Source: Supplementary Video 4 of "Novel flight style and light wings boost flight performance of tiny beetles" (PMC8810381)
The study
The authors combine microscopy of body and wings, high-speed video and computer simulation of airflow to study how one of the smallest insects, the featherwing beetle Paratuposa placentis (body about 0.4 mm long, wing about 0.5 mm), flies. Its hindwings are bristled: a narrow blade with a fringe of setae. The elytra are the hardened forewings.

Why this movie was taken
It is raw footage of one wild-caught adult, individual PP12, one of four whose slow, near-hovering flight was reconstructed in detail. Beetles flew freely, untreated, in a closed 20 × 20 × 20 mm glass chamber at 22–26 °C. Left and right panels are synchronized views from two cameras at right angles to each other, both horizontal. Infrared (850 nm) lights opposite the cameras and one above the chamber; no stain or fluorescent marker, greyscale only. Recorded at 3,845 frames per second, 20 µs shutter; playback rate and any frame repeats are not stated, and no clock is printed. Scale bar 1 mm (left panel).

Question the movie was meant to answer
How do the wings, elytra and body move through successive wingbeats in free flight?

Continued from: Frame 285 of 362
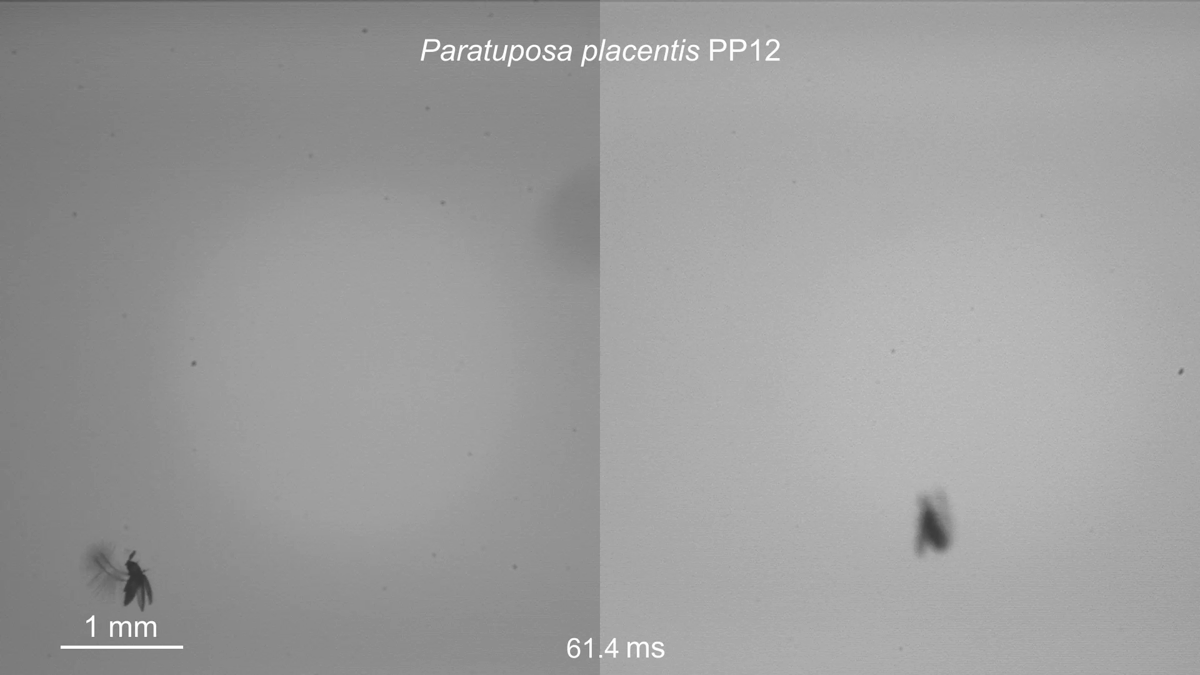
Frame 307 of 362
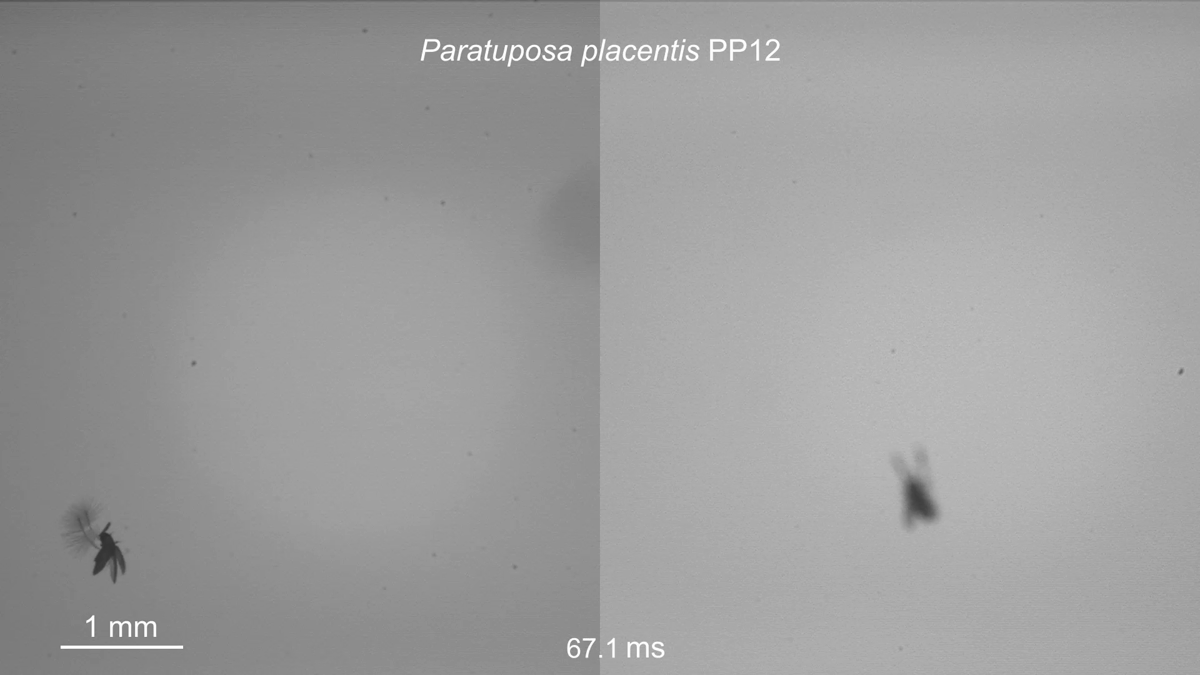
The beetle strengthens its climb over about one wingbeat, rising at about 4 cm/s in both views, up from about 3 cm/s. That gain needs an average upward force of only about 1.2 body weights, so the surplus is shrinking and the climb is levelling toward a steady rate. Headward travel slows further to about 4 cm/s, while the abdomen hangs vertical at dorsal reversal; a steeper body would reduce thrust.

The hindwings spread to the flanks at 62.4 ms, gather dorsally by 64.2 ms, part by 65.3 ms, and again rise before the head at 67.1 ms as a clearly open V. The elytra open to roughly 115° and nearly close again, still opposing the wings.

Sideways drift has resumed at about 2 cm/s, now in the reverse direction, toward the side to which the head end leans. The wing on that side sits lower at 62.4, 65.3 and 66.1 ms, but the pair is roughly symmetric about the tilted body. The beetle is therefore probably drifting because its whole force is tilted, rather than because one wing beats harder.

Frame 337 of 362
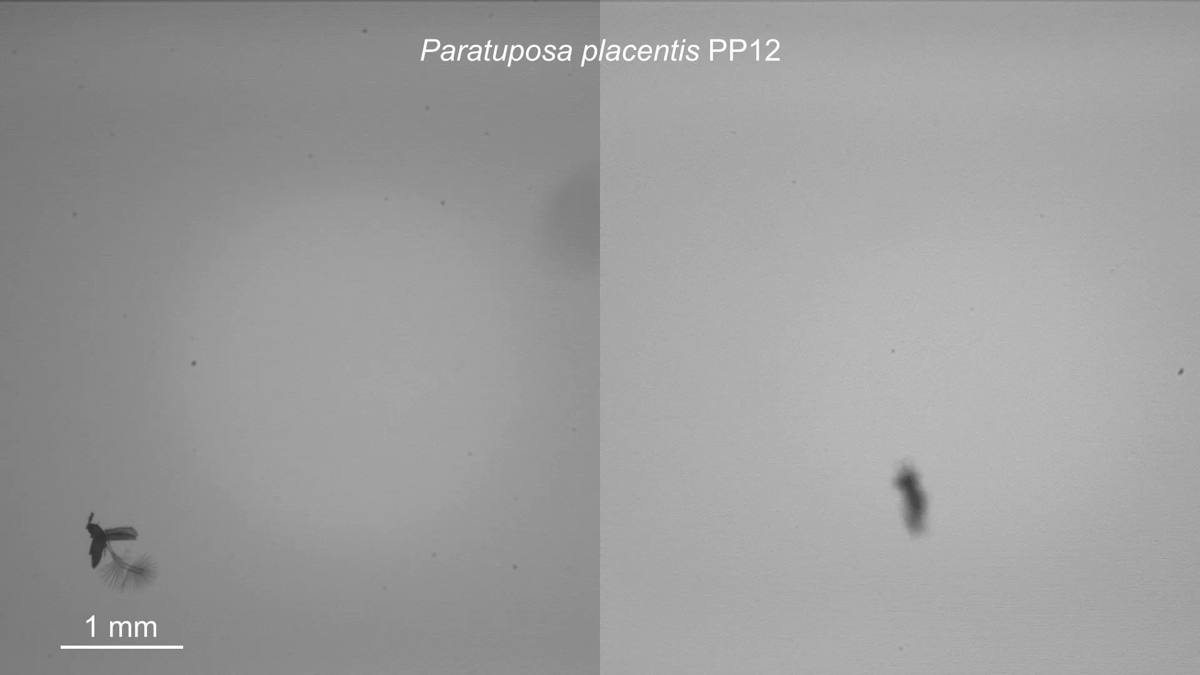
The beetle makes one last rearward power sweep, after which the movie holds a single image. Body, wings and elytra are then identical and the clock is gone, so this stillness is not hovering and no later behaviour can be inferred.

From the open V before the head at 67.1 ms, the hindwings pass the flanks at about 68.1–68.4 ms and end low on the dorsal side by 68.9 ms, the last recorded moment; half the beat's range is crossed in under a millisecond. There their setal fans are broad from the side, but the body largely hides them from the front, so they are probably nearing dorsal reversal. At mid-sweep one wing slants down while the other is almost level, yet they are roughly symmetric about the leaning body, again favouring a tilted total force over unequal strokes.

The elytra reopen from nearly closed to about 100° from the abdomen, opposing the wings as in earlier beats. The head end moves forward and slightly upward, compatible with continued climbing, although too little of the beat is shown to measure the rate.

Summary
*Paratuposa* first parachutes and then flies. It enters with its bristled wings held still in a raised V and falls at about 16–19 cm/s without a single stroke until about 11 ms, longer than one and a half beats, while wing drag carries much of its weight. A powered but shortened downstroke at 11–13 ms restarts flight. From then on the wings sweep broadside between the dorsal side and the front of the head, about 180–185 times per second. After each sweep the wings turn over and rise, apparently edge-first, which probably preserves most of the sweep's weight support. The elytra open as the wings move dorsally and nearly close as they move ventrally, probably limiting body pitching.

The first full beat cut sinking from about 17 to 13 cm/s by 21 ms, needing an average upward force approaching twice body weight. Sinking then eased to about 9 cm/s near 29 ms, 6 near 37 ms and 3 near 41 ms, and passed through zero near 48 ms. The animal climbed at about 4 cm/s by 62–67 ms, as the force surplus shrank from about half to a fifth of body weight. Headward travel began with the first strokes (about 3 cm/s by 16 ms), peaked near 9 cm/s around 37–40 ms and fell to about 4 cm/s. Early on the beetle also probably turned by some tens of degrees about its vertical axis. The movie ends on a held image after 68.9 ms, so the beetle's stopping is not behaviour.

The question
The movie answers this partly. Each full beat has two fast sweeps, one toward the head side (27.3–28.3, 38.0–39.0 ms) and one toward the back (25.0, 35.6 ms). Slower gathering and lifting separates them: dorsally at 15.3, 26.5 and 36.7 ms, ventrally at 23.9, 40.6 and 67.1 ms. The opening stroke differs: it turns back at the flanks, with no ventral reversal. The elytra swing opposite to the wings, between about 30° and 115–135° from the abdomen. The body rocks within each beat but returned to within a few degrees of its starting pitch over one beat (38.8–44 ms); at dorsal reversal the abdomen became steeper, from about 60° to 90° below horizontal, between 32 and 64 ms. Exact wing paths, angles and forces require three-dimensional reconstruction. Elytral braking is here an inference from timing, though it agrees with other work on featherwing beetles (PMC9975656).

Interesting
1. The beetle holds its wings still while falling, then restarts within about a millisecond. Bristled wings may serve as a parachute between bouts of flapping. I am confident of the pause, but it is one event, and what set it off is unknown. Recording more descents, and dropping dead beetles with wings fixed raised, would test how common it is and how much weight drag supports.

2. It turns a fast descent into a climb without an obvious change in beat frequency. It may adjust stroke amplitude, wing pitch or body tilt; the steepening body fits the last. I am confident of the change in flight, but not of its control. Measuring these variables beat by beat and simulating their forces would test it.

3. The wings gather closely at dorsal reversal (15.3, 31–32 ms), then peel apart, but stay apart at clearly viewed ventral reversals (50.7, 67.1 ms). This could add force by a clap-and-fling-like mechanism, or reduce drag as the paired wings rise. The close dorsal approach is clear; contact is unresolved. Higher magnification and simulations with varied wing spacing could show whether proximity matters.

4. The elytra keep step with the wings through descent and climb. Their own muscles, or passive coupling through the thorax, could drive them. The timing is clear, the cause unknown. Moving the wings of freshly killed beetles and mapping muscles by micro-CT would help separate these; flights with elytra trimmed or fixed would test their effect on pitching.

